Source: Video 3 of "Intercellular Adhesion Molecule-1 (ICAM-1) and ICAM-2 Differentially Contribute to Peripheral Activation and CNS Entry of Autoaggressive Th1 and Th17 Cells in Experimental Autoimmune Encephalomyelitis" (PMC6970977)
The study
The authors compare normal (WT) mice and mice lacking the adhesion molecules ICAM-1 and ICAM-2, and test what these molecules do in the activation of myelin-specific T cells and in their movement across the blood-brain barrier.

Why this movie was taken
It is the WT condition of an in vitro barrier model. A layer of primary mouse brain microvascular endothelial cells (grey, phase contrast) lies in a flow chamber. Two kinds of mouse T cell, polarized in vitro, are mixed about 1:1 and perfused over it: Th1 (red) and Th17 (green), seen by fluorescence. The arrow at top right shows flow direction. In the protocol, low shear (0.1 dyn/cm2, labelled "Acquisition phase") lasts 5 min, then 1.5 dyn/cm2 for 25 min. 10x objective; timer in minutes:seconds; scale bar 50 µm. Digital zoom-ins of example cells appear. The caption does not say whether the endothelium was cytokine-stimulated; the frame interval is not stated.

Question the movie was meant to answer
How do Th1 and Th17 cells behave on WT brain endothelium under flow, and do the two differ?

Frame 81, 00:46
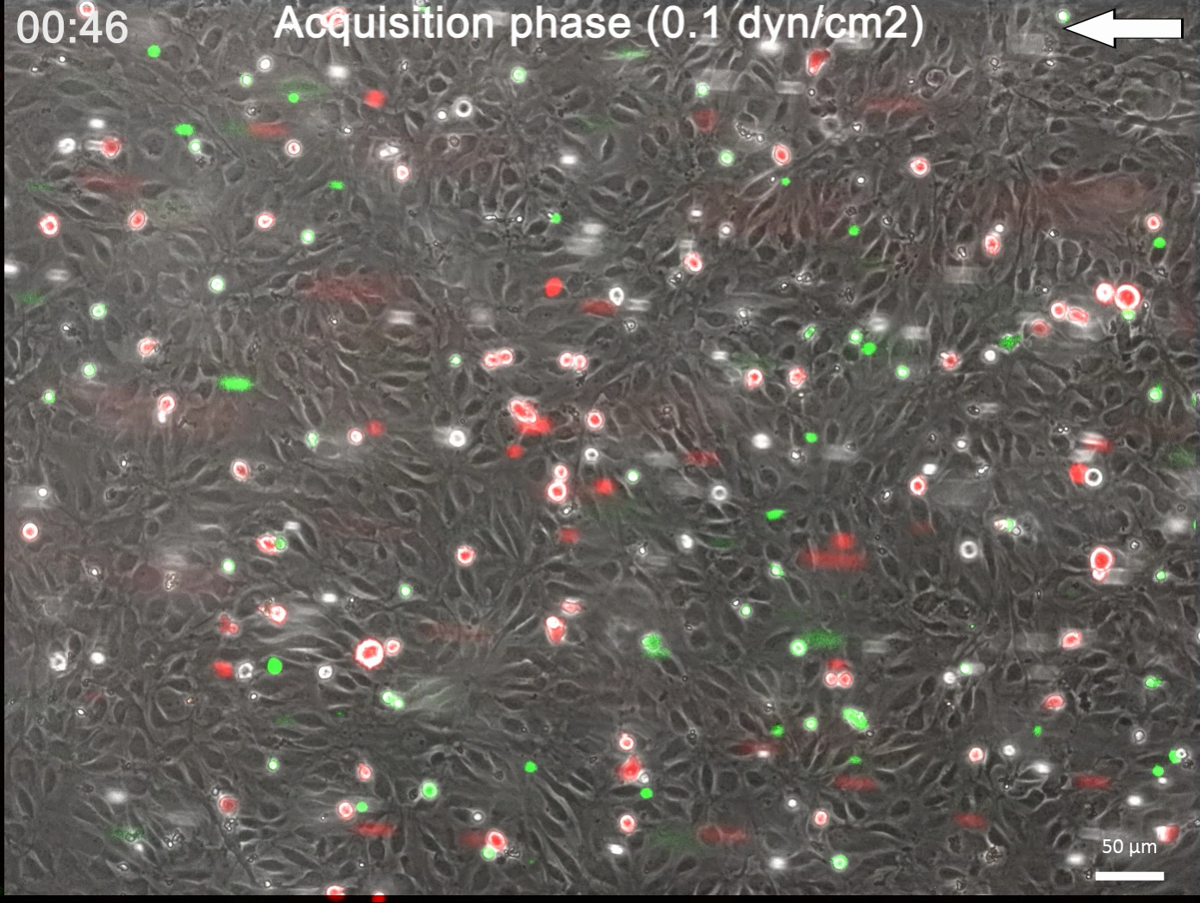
This is a stripped-down blood-brain barrier: spindle-shaped brain endothelial cells, packed into a continuous layer, form the vessel wall, and Th1 and Th17 cells flow over it as they would through an inflamed venule. In earlier work on this kind of endothelium, low shear lets T cells settle, ICAM-1 and VCAM-1 mediate their arrest, and ICAM-1 and ICAM-2 are then needed for them to polarize and crawl, preferentially against flow, until they find a place to cross (PMC3560242). Chemokine-activated integrins such as LFA-1 and α4-integrin are the T cell partners. Because this endothelium has both ICAMs, the movie sets the baseline for the knockout and asks whether the two subsets use the wall differently.

At 46 seconds the T cells are still being captured. The weak shear gives slow-moving cells time to form bonds, and many Th1 and Th17 cells already sit as sharp, round, phase-bright bodies, probably newly bound. Others are still travelling, blurred into streaks along the flow; their fluorescence and phase images do not coincide, probably because they moved between exposures. Most sharp cells are round, with little sign of the spreading expected of crawling. One frame cannot separate firm arrest from slow rolling, and the stronger shear to come will test that.

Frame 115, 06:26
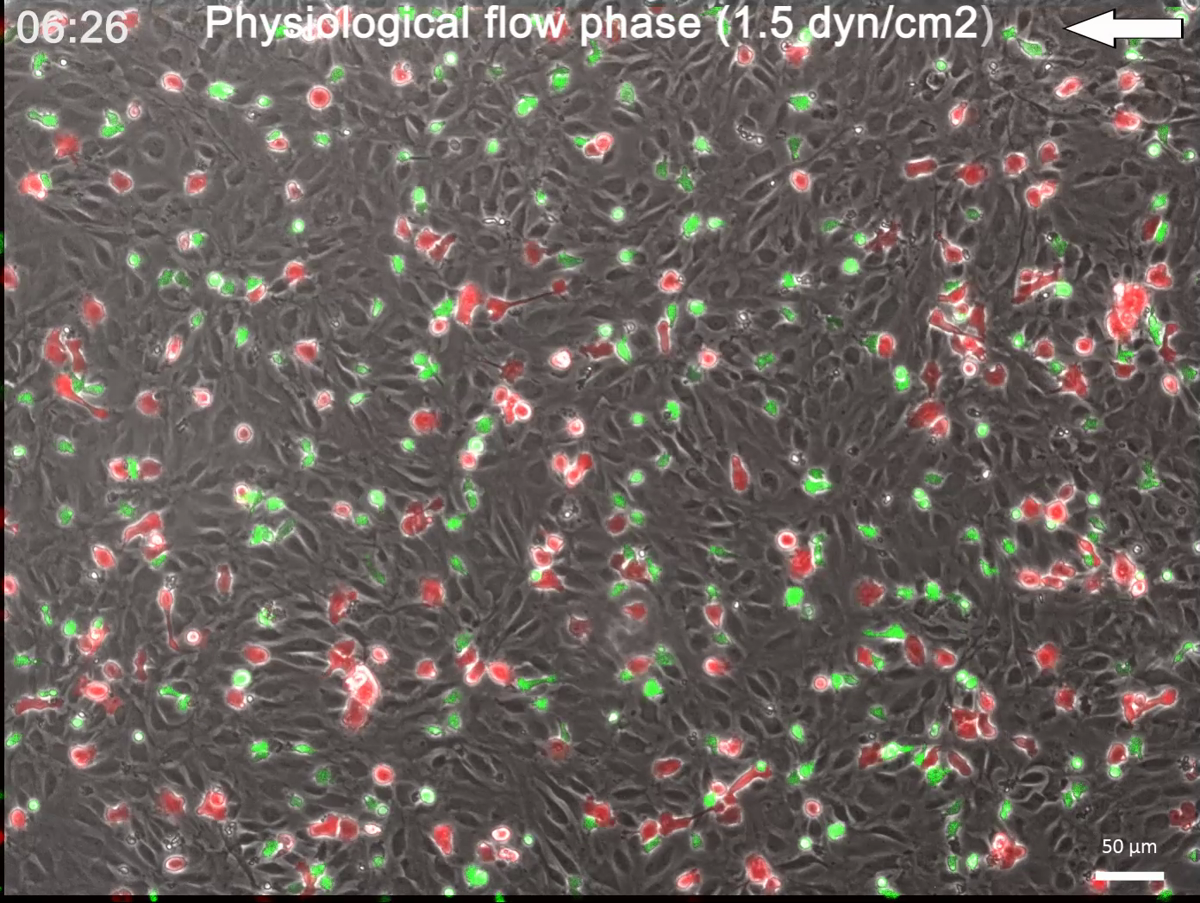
Both subsets have gone from capture to shear-resistant adhesion, and many cells are now polarizing. The label changes to strong shear between 03:16 and 03:36, but the flow itself probably rose near 05:00, when the protocol's five-minute capture phase ends. Until 04:56 travellers kept passing as similarly short streaks, which a fifteen-fold rise should have lengthened; by 05:06 nearly all were gone, as expected when strong flow clears unbound cells. Bound Th1 cells levelled off by about 03:00, whereas Th17 cells kept accumulating until nearly 05:00. This may reflect later delivery rather than weaker capture.

No mass detachment followed. Th1 counts held, and the modest Th17 fall is about what losing the travellers would give, so most bonds were already strong, or strengthened quickly. This probably reflects chemokine-activated LFA-1 and α4-integrins engaging ICAM-1, ICAM-2 and VCAM-1, although nothing here blocks or labels them.

Phase and fluorescence now coincide in most cells, supporting motion as the cause of the earlier mismatch. Many T cells have become flatter, angular or elongated, some with trailing processes; others stay round, including a Th1 cell nearly stationary since 01:46. Small shifts by spread cells suggest crawling, without a clear common direction. Th1 cells look larger and form more clumps, but both subsets withstand the shear. Flattening alone does not show that cells have crossed.

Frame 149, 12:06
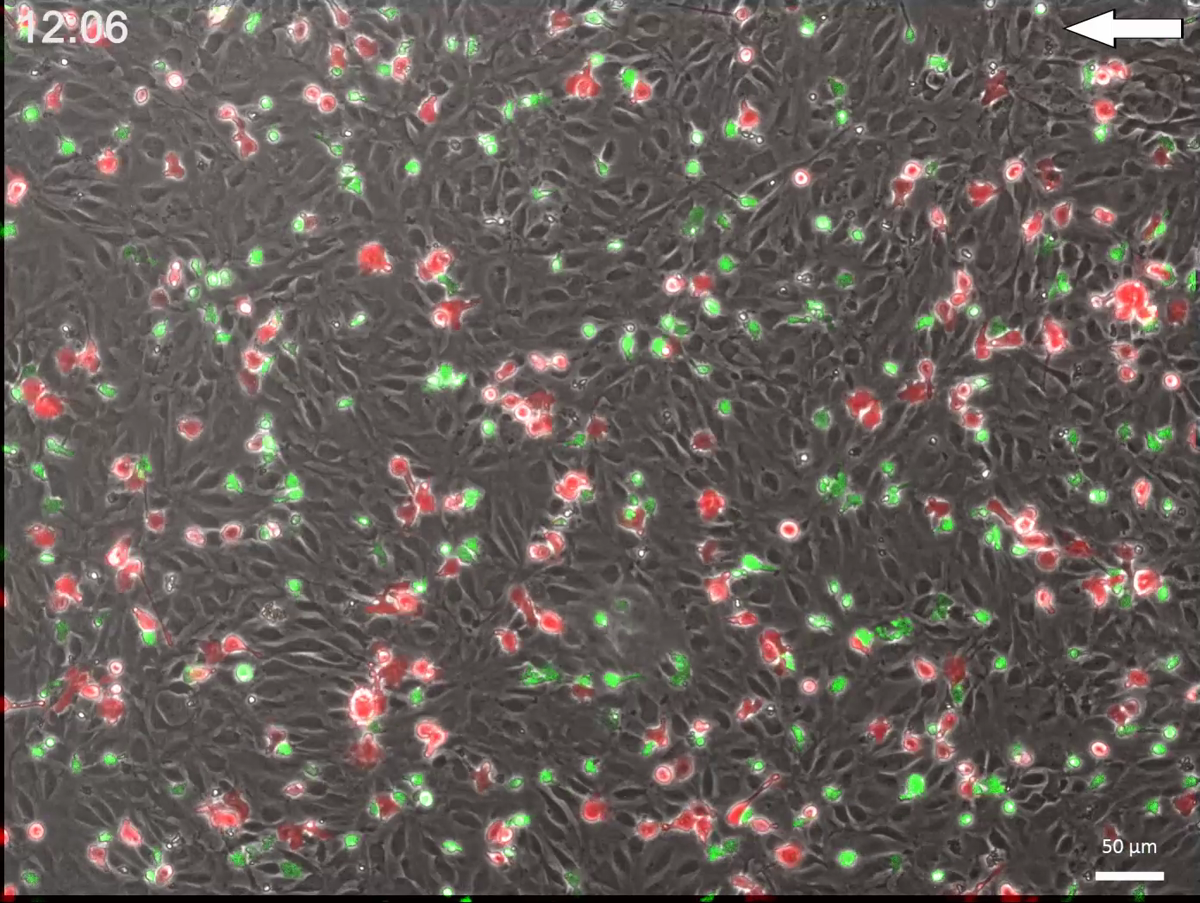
T cells of both subsets are now searching the endothelium by crawling, while the endothelial cells beneath barely move. One Th1 cell leaves a stationary, round Th1 neighbour and travels roughly 75 µm downstream and sideways in under six minutes. A bright Th17 cell near that pair moves about half as far, becoming polarized with a tail. Tracks this gradual suggest actin-driven crawling on integrin bonds, probably LFA-1 on ICAM-1 and ICAM-2, rather than rolling. The round Th1 cell stays anchored without polarizing, so adhesion alone does not trigger crawling.

Some Th17 cells may now be crossing. Two that stayed almost in place as compact, bright bodies spread into broader, patchy, halo-poor shapes between about 10:16 and 12:06. Loss of the phase halo is expected when a T cell slips beneath endothelium, but flattening on top could look similar. Some Th1 cells are also flat and phase-dark, so these examples do not establish a subset difference.

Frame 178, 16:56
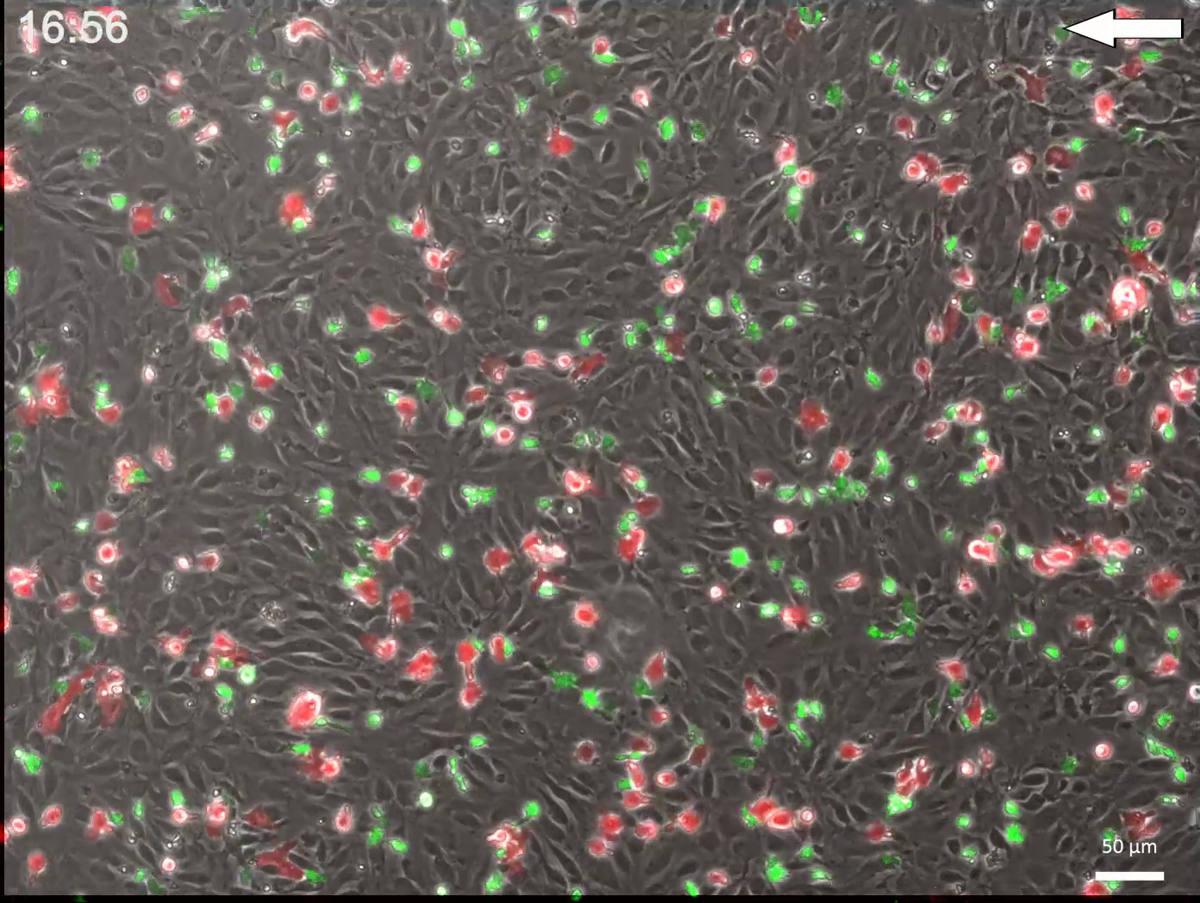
T cells of both subsets keep crawling, and some now advance against the flow, which the current cannot explain. The clearest is an elongated Th1 cell that travels about 75 µm upstream and some 25 µm sideways in under five minutes. Near the centre, two Th1 cells draw apart while joined by a thin strand, probably a stretched trailing tail; the strand has gone by 15:16, and the upstream cell advances about 25 µm against flow over the interval, roughly half of it after the strand is lost. Another Th1 body elongates into a dumbbell, possibly two attached cells, and travels some 50 µm sideways and upstream. A large Th1 body instead moves nearly 60 µm downstream, so the endothelium imposes no common direction here.

Nearby, a flat, patchy Th17 cell creeps upstream, and another glides downstream while becoming smoother and dimmer. These halo-poor cells therefore remain motile, which fits migration beneath the endothelium but also flat crawling on top. A few round cells of both subsets have hardly moved. Adhesion broadly holds, with no clear subset difference.

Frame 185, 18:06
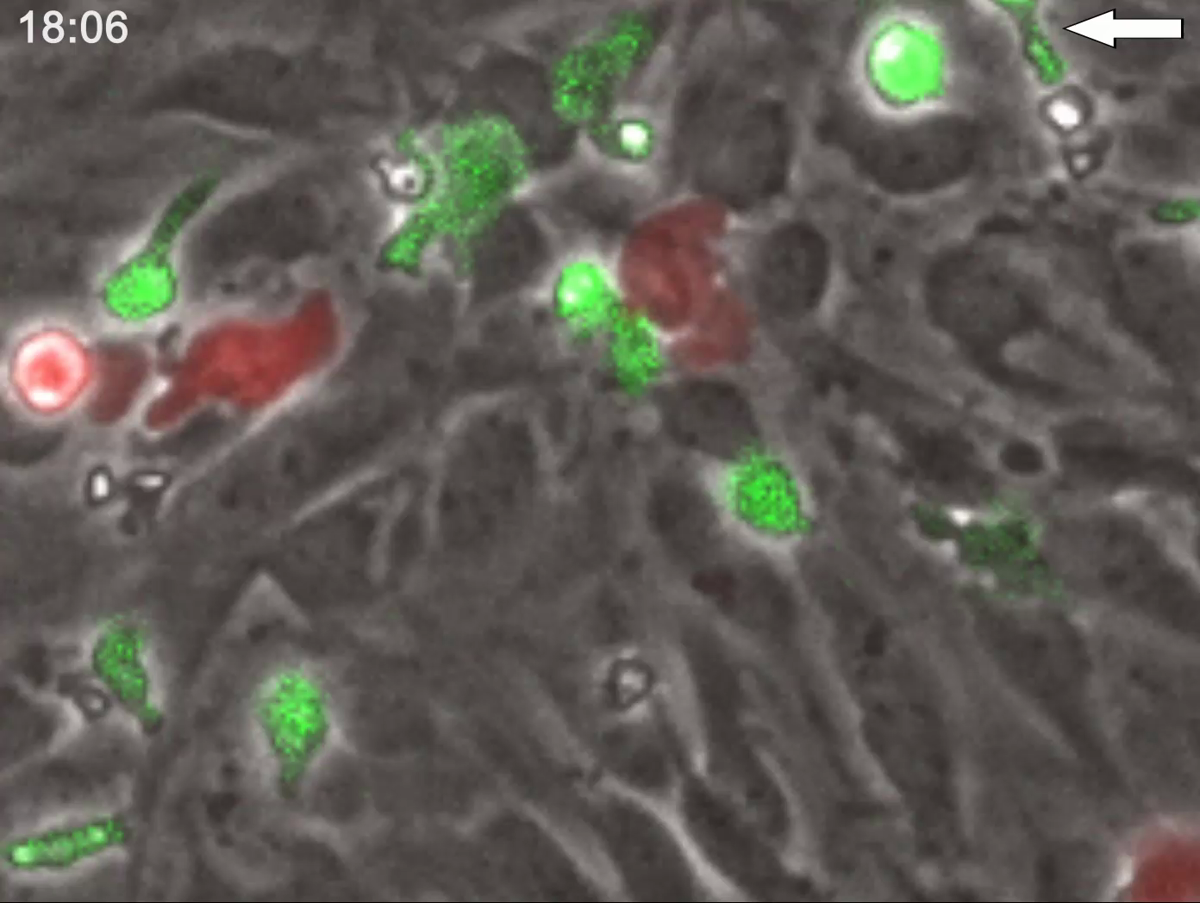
T cells of both subsets appear to span several stages of interaction with the endothelium at once. The digital zoom, not cell growth, enlarges them here. A round Th1 cell and a round Th17 cell keep bright phase halos, so both still stand proud of the monolayer. A lobed Th1 cell, a neighbouring elongated Th1 cell and a broad Th17 cell are instead flat, dimmer and largely halo-free, as expected if they have slipped beneath the endothelium. They hold nearly the same shapes through the last 20 seconds, so this stretch shows their state rather than the crossing itself.

Other cells may be partway. A Th17 cell has a bright, rounded body and a dim, dark extension pointing upstream, and the round Th1 cell abuts a similar dim patch. Each could be a protrusion pushed under the endothelium, but a trailing tail or a separate flat cell would fit too. Both subsets take on the flat form, so this view still shows no qualitative difference.

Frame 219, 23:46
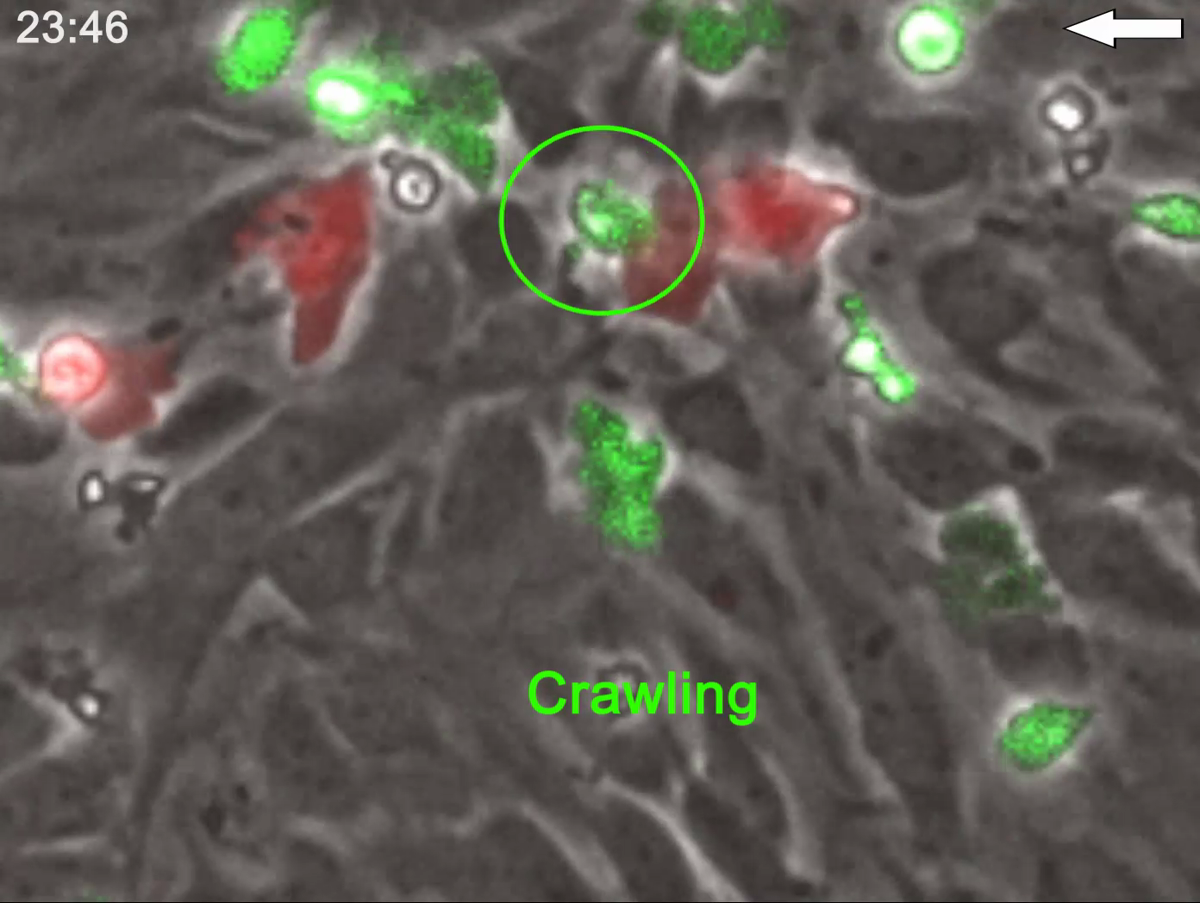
A Th17 cell, which the authors mark as crawling, searches the endothelium at a steady pace, covering about seven round-cell diameters across and against the flow. Its repeated protrusions and changing outline suggest actin-driven propulsion, with integrin bonds at the front probably forming as rear bonds release. It keeps a bright phase rim for much of the route, so it is probably still on the luminal side. A Th1 cell entering from upstream crawls downstream at similar speed, so motility is not peculiar to Th17 cells.

The earlier ambiguous extension is better read as a trailing tail: that Th17 body moves away past the anchored round Th1 cell, stretching the extension before it disappears.

Another bright Th17 cell passes across a broad, flat Th17 cell, which persists. This overlap suggests different levels and strengthens the case that the flat cell lies beneath the endothelium, although one cell climbing over another remains possible.

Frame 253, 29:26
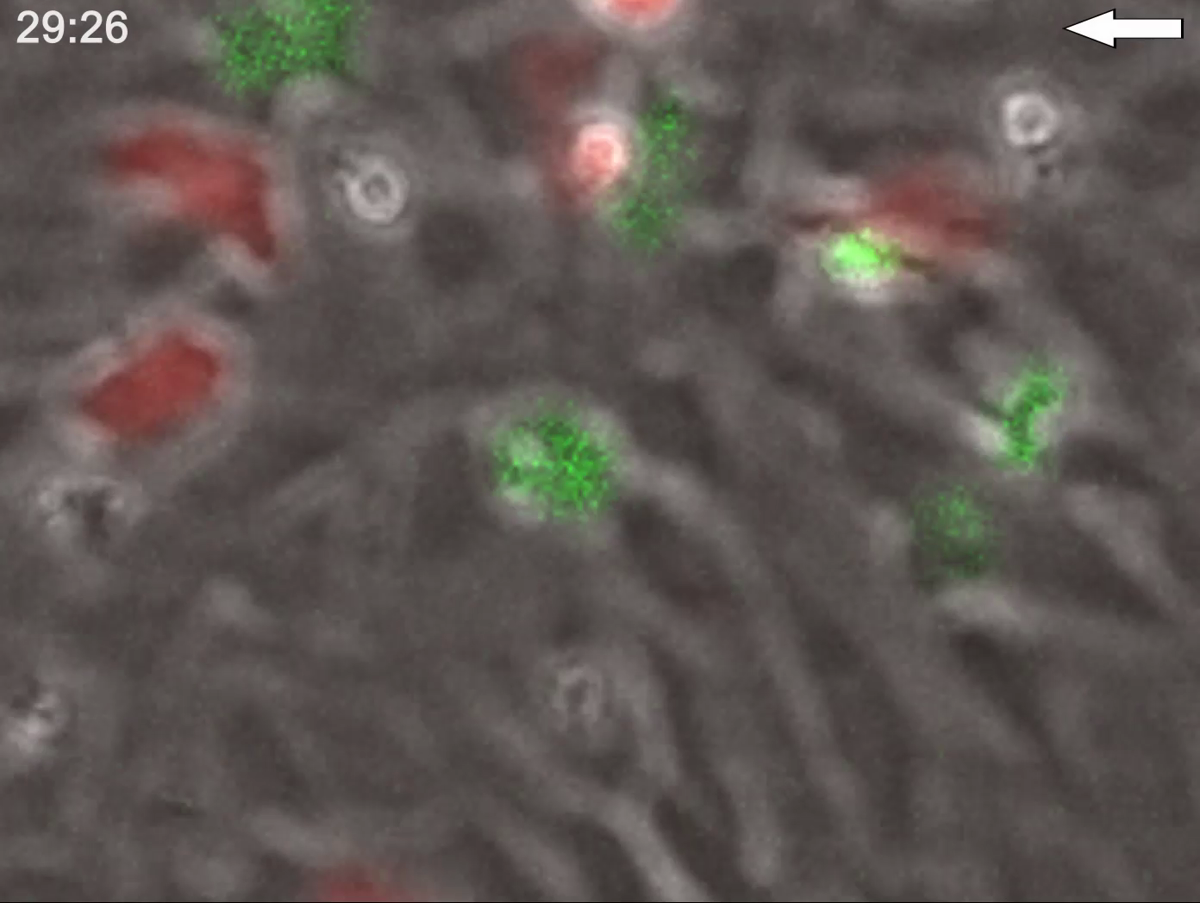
A Th1 cell now appears to cross the brain endothelium, the clearest diapedesis so far. The Th1 cell anchored at the downstream side kept its bright, round body beside a dim patch. From about 25:36 to 28:26 that body shrinks to a small knob and disappears while the dim part expands into a flat cell. This transfer of cell volume suggests that the patch was its own protrusion, not a separate cell, and that prolonged arrest can end in crossing. Actomyosin contraction probably squeezes the rear and nucleus through the opening.

A second Th1 cell stops, narrows and shows a bright knob over a growing dim patch from 27:36, probably part-way across.

The marked Th17 cell instead keeps crawling upstream, about five cell diameters by 28:26, passing over a flat Th1 cell that also moves upstream, perhaps beneath the endothelium. These few cells do not establish a subset difference. Focus is lost by 29:26, so halos there cannot indicate position.

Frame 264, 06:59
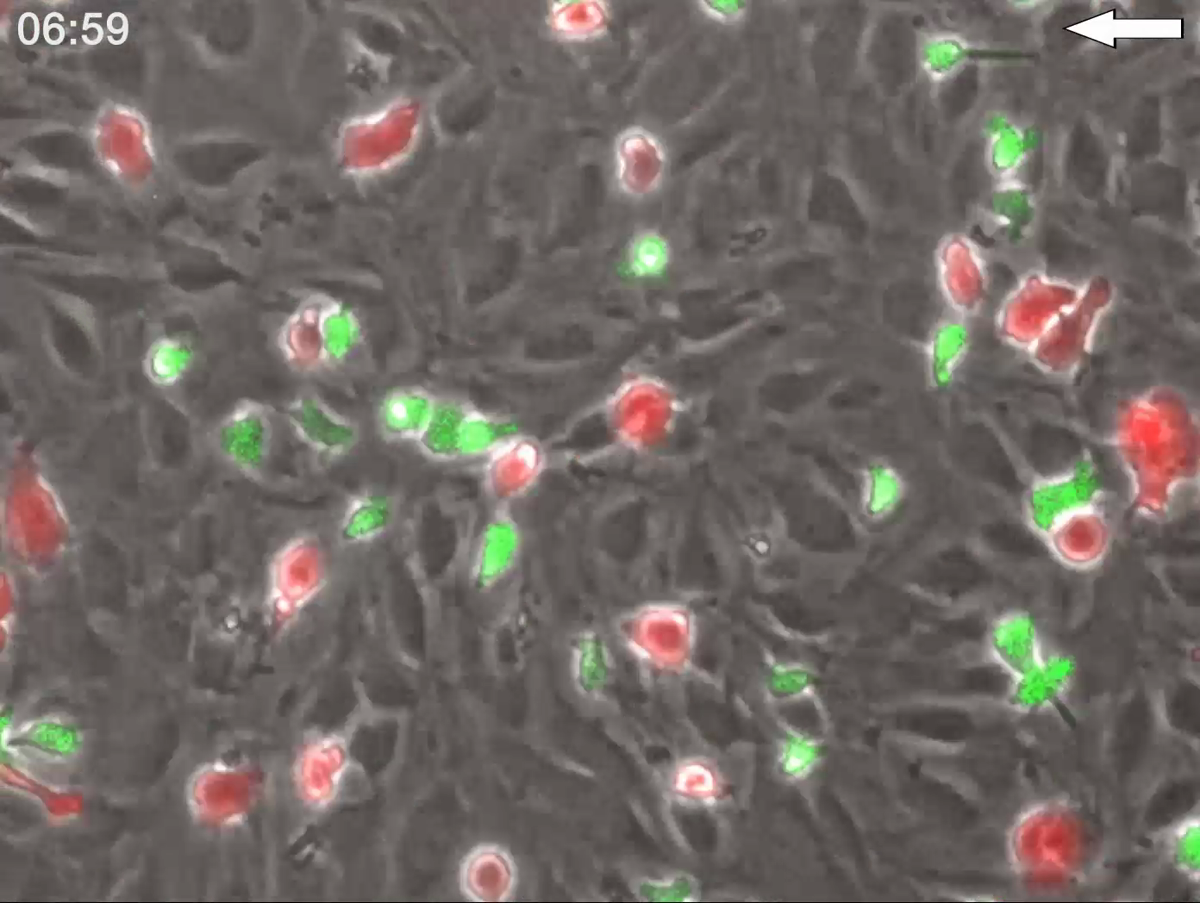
The movie returns to the early phase of strong flow (05:49 to 06:59), so the T cells have not detached, rounded up or re-emerged. Both subsets are again newly arrested on the luminal surface and starting to polarize. Most Th1 cells keep a bright rim, some still round and others elongated or lobed. Many Th17 cells are small and angular, and a few are already dim with weak halos. By 29:46, both subsets had more broad, dim, halo-poor cells, as expected if cells progress from adhesion to crossing, although the late focus was poorer.

Few cells shift appreciably in this minute, so integrin bonds probably hold against drag. One Th17 cell carries a thin, straight, dark strand pointing upstream. This could be a membrane tether stretched by flow from an anchor point, or the trailing tail of a cell moving downstream. Th1 cells look bulkier, but adhesion shows no clear subset difference here.

